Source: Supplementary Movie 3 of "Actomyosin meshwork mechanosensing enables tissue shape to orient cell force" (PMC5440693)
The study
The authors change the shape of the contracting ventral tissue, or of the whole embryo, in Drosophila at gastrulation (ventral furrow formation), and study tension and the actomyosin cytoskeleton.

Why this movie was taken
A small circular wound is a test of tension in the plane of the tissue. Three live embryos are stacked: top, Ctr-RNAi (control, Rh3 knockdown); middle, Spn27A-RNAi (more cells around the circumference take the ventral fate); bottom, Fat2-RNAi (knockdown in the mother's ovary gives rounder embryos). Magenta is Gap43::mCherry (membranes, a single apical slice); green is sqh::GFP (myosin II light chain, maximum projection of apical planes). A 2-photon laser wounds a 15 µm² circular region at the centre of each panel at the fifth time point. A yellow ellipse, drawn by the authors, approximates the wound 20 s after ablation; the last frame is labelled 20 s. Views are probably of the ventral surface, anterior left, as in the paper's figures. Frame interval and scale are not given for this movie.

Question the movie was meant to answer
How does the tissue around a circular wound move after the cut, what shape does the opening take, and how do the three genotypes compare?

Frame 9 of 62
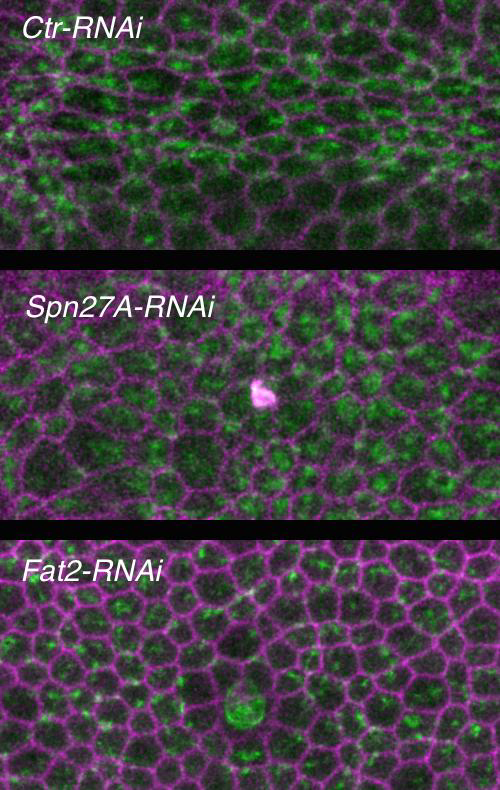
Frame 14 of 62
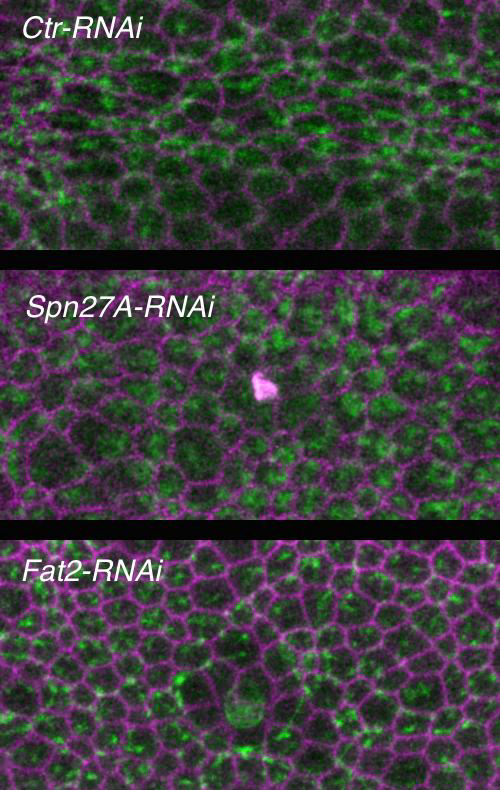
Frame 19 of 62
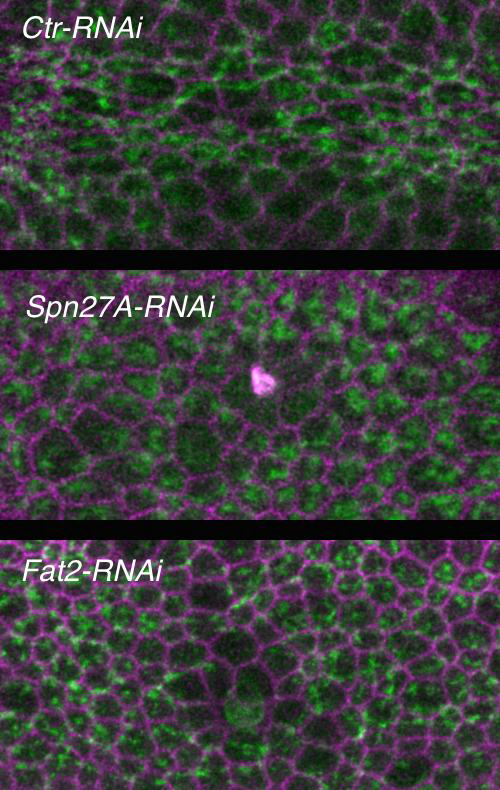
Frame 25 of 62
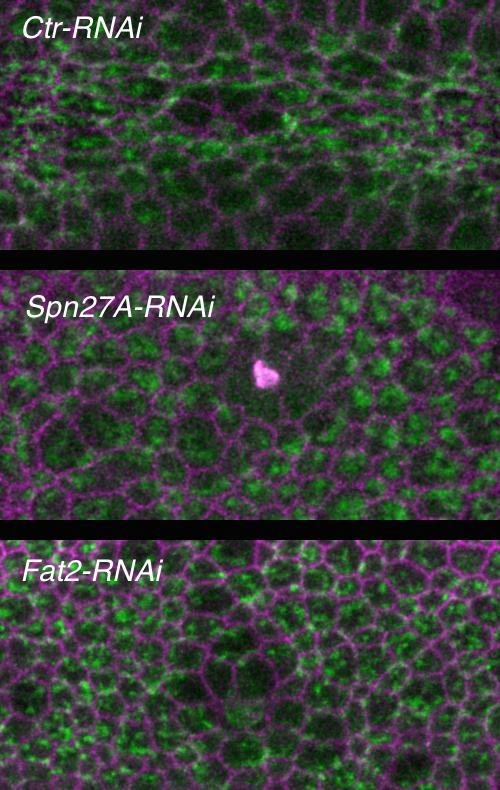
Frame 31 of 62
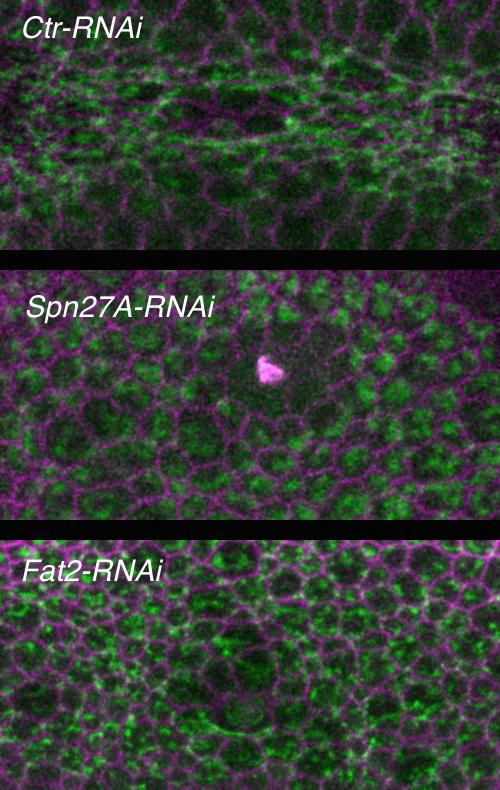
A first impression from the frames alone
Myosin loss seems to spread outward through intact neighbours over tens of frames, far beyond the target, instead of appearing as an immediate recoil. Seen: just after the cut, the cells bordering the burnt body still carry medial myosin. By about frames 14-19 the nearest and tail-ward apices are dark. By frames 27-43 cells further out are dark too, and the final round patch is clearly larger than the authors' 20 s ellipse. Gap43 outlines remain inside it. There is no initial jump like the control's. Established: passive recoil after ablation is usually fastest at first and then slows. Inference: delayed, spreading loss could be neighbours yielding one after another as they are stretched, a damage signal such as calcium or loss of Rho1 activity moving through the sheet, or tissue bulging or sinking out of the slice. The first two would mean that the late patch reports how contractility fails as well as prior tension.

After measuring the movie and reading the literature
Myosin slides off a wound and fades inside
After a small laser burn in one fly embryo, the dark zone that slowly spreads through cells with outlines still visible is partly the surface myosin layer pulling outward and partly myosin signal vanishing close to the burn, for a reason the movie cannot show.

The dark patch is real and delayed, and it grows well past the authors' ellipse. Its cause is mixed, and the movie cannot settle all of it.

First, what went against a simple tearing account. If myosin were only moved, a synthetic movie says cell levels inside fixed outlines would hardly change. In the embryo 8 of 21 nearby cells fall below 0.7 of far tissue by frame 25, and 9 by frame 37. Loss also does not reliably follow shift: shift came first in 5 cells, loss first in 4, and 4 lost without shifting. The shift of the myosin centroid within a cell, which looked persuasive, also appears when fading is simulated, so it is set aside.

What stands. The myosin layer moves outward relative to the outlines in 8 of 8 directions at frames 16, 31 and 43; off-wound centres give 0-3 of 8. Its speed is like a simulated movement and unlike a simulated fade. The movement starts at about 0.2 px per frame, reaches about 0.65, then slows. A planted early jump would have been recovered. These speeds are far below the line-cut speeds in Fig 1d, though the wounds differ.

Following the moving myosin separates two zones. Beyond 65 px nearly all structured signal is kept. At 45-65 px about a third goes by frame 31. At 22-45 px it falls from 1.15 to 0.46 by frame 16 and 0.14 by frame 31. Stretch is only 1.18-fold at frame 16, so dilution does not explain that drop. Direct damage, a signal, disassembly under load, or focus remain possible. Thus the reader's "loss in neighbours" is right near the burn, while the wider part is largely movement.

A caution: outlines lie 1-2 µm below the myosin, so they do not show that cell tops stayed in place.

Repeats. Relative outward motion occurs at 3 of 3 wounds in this movie (7 of 8 sectors in control at its 20 s frame; 6-8 of 8 in Fat2). Inner loss after flow correction was measured only in Spn27A. Without a laser, junction-weakened tissue parts into myosin islands with outlines between (1 of 4 other movies, by eye), so a laser-specific signal is not needed for that look.

Known or new. Opening of the myosin meshwork is the authors' reading, and tearing from junctions is established. What is left is an accelerating time course and an inner zone of loss in one embryo. Replicates, cross-sections and a calcium or Rho1 sensor are needed.

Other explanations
A. Damage signal switching myosin off cell by cell, as cause of the inner loss: about 15%. For: inner-ring loss survives the flow correction; 4 of 21 cells lose without shifting and 4 lose first; a broadly outward order in 5 cells. Against as the whole story: 8 of 8 outward sectors, and little loss beyond 65 px. 
B. Cells yielding in turn under stretch: compatible with the mixture; area factor following the myosin rises to 1.55 in the inner ring by f31, and loss there is already more than half by f16 when the factor is 1.18. So dilution alone does not explain it. True apical area is unmeasured.
C. Tissue bulging or sinking out of focus as main cause: about 12%. For: inner outlines fade too, steady image drift, late dimming at upper right. Against: outward motion all round and the outer pile-up. It may contribute to inner loss; no z-stack.
D. Bleaching or display scaling: rejected, loss is local and normalised to far tissue.
E. Cells dark from the first post-cut frame: rejected for the 25-40 px ring (0.96 at f6); open for cells touching the burn, whose outlines are dim at once.

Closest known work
Nearest opened: PMC5440693 (source). Same: opening of the apical myosin meshwork at the wound, and tears. Left as new: the slow, accelerating time course, and the split between outer movement and inner loss, in one wound.
PMC7054018 (review, relevant passages): networks tear away from junctions when adhesion is lowered and pull membrane tethers; fragmentation from junctions in wild type. Same kind of separation; no laser-started spread.
PMC8896829 (ablation passages): ventral cuts whose width change was "relatively linear" over 20 s, so lack of a strong first jump is not unusual; no acceleration in passages read, other genotype.
PMC3629559 (abstract only): calcium wave several cell rows from embryo wounds; supports rival A as a possibility, no myosin loss shown.
Martin 2010 and Jodoin 2015 were not found by search and not opened.

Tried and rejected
Myosin centroid shift as proof of movement: withdrawn. At f25, 15 of 21 near cells shift outward by at least 1.5 px (2 inward), but 5 of 16 far cells do too, and a synthetic fade in place gives 11 of 21.
"Rim cells keep near-normal levels": narrowed; only 9 of 21 stay at or above 0.8 inside their outlines at f25.
"Total within 95 px falls only 11%, as transport predicts": withdrawn; above haze the fall is 0.42 to 0.28-0.29, about a third, and within 115 px 0.41 to 0.29-0.32, while transport should give about 10%.
Myosin-frame totals without haze removal (20 of 21 cells at or above 0.8 at f25) are inflated by area times haze; not used as evidence of conservation.
Off-wound centres give up to 3 of 8 outward sectors. Fat2 drops to 6 of 8 at f20. AP/DV opening in Ctr and Fat2 is dominated by tissue-wide motion. arm-RNAi area fractions were uninformative. Automatic dark area fails before f16.

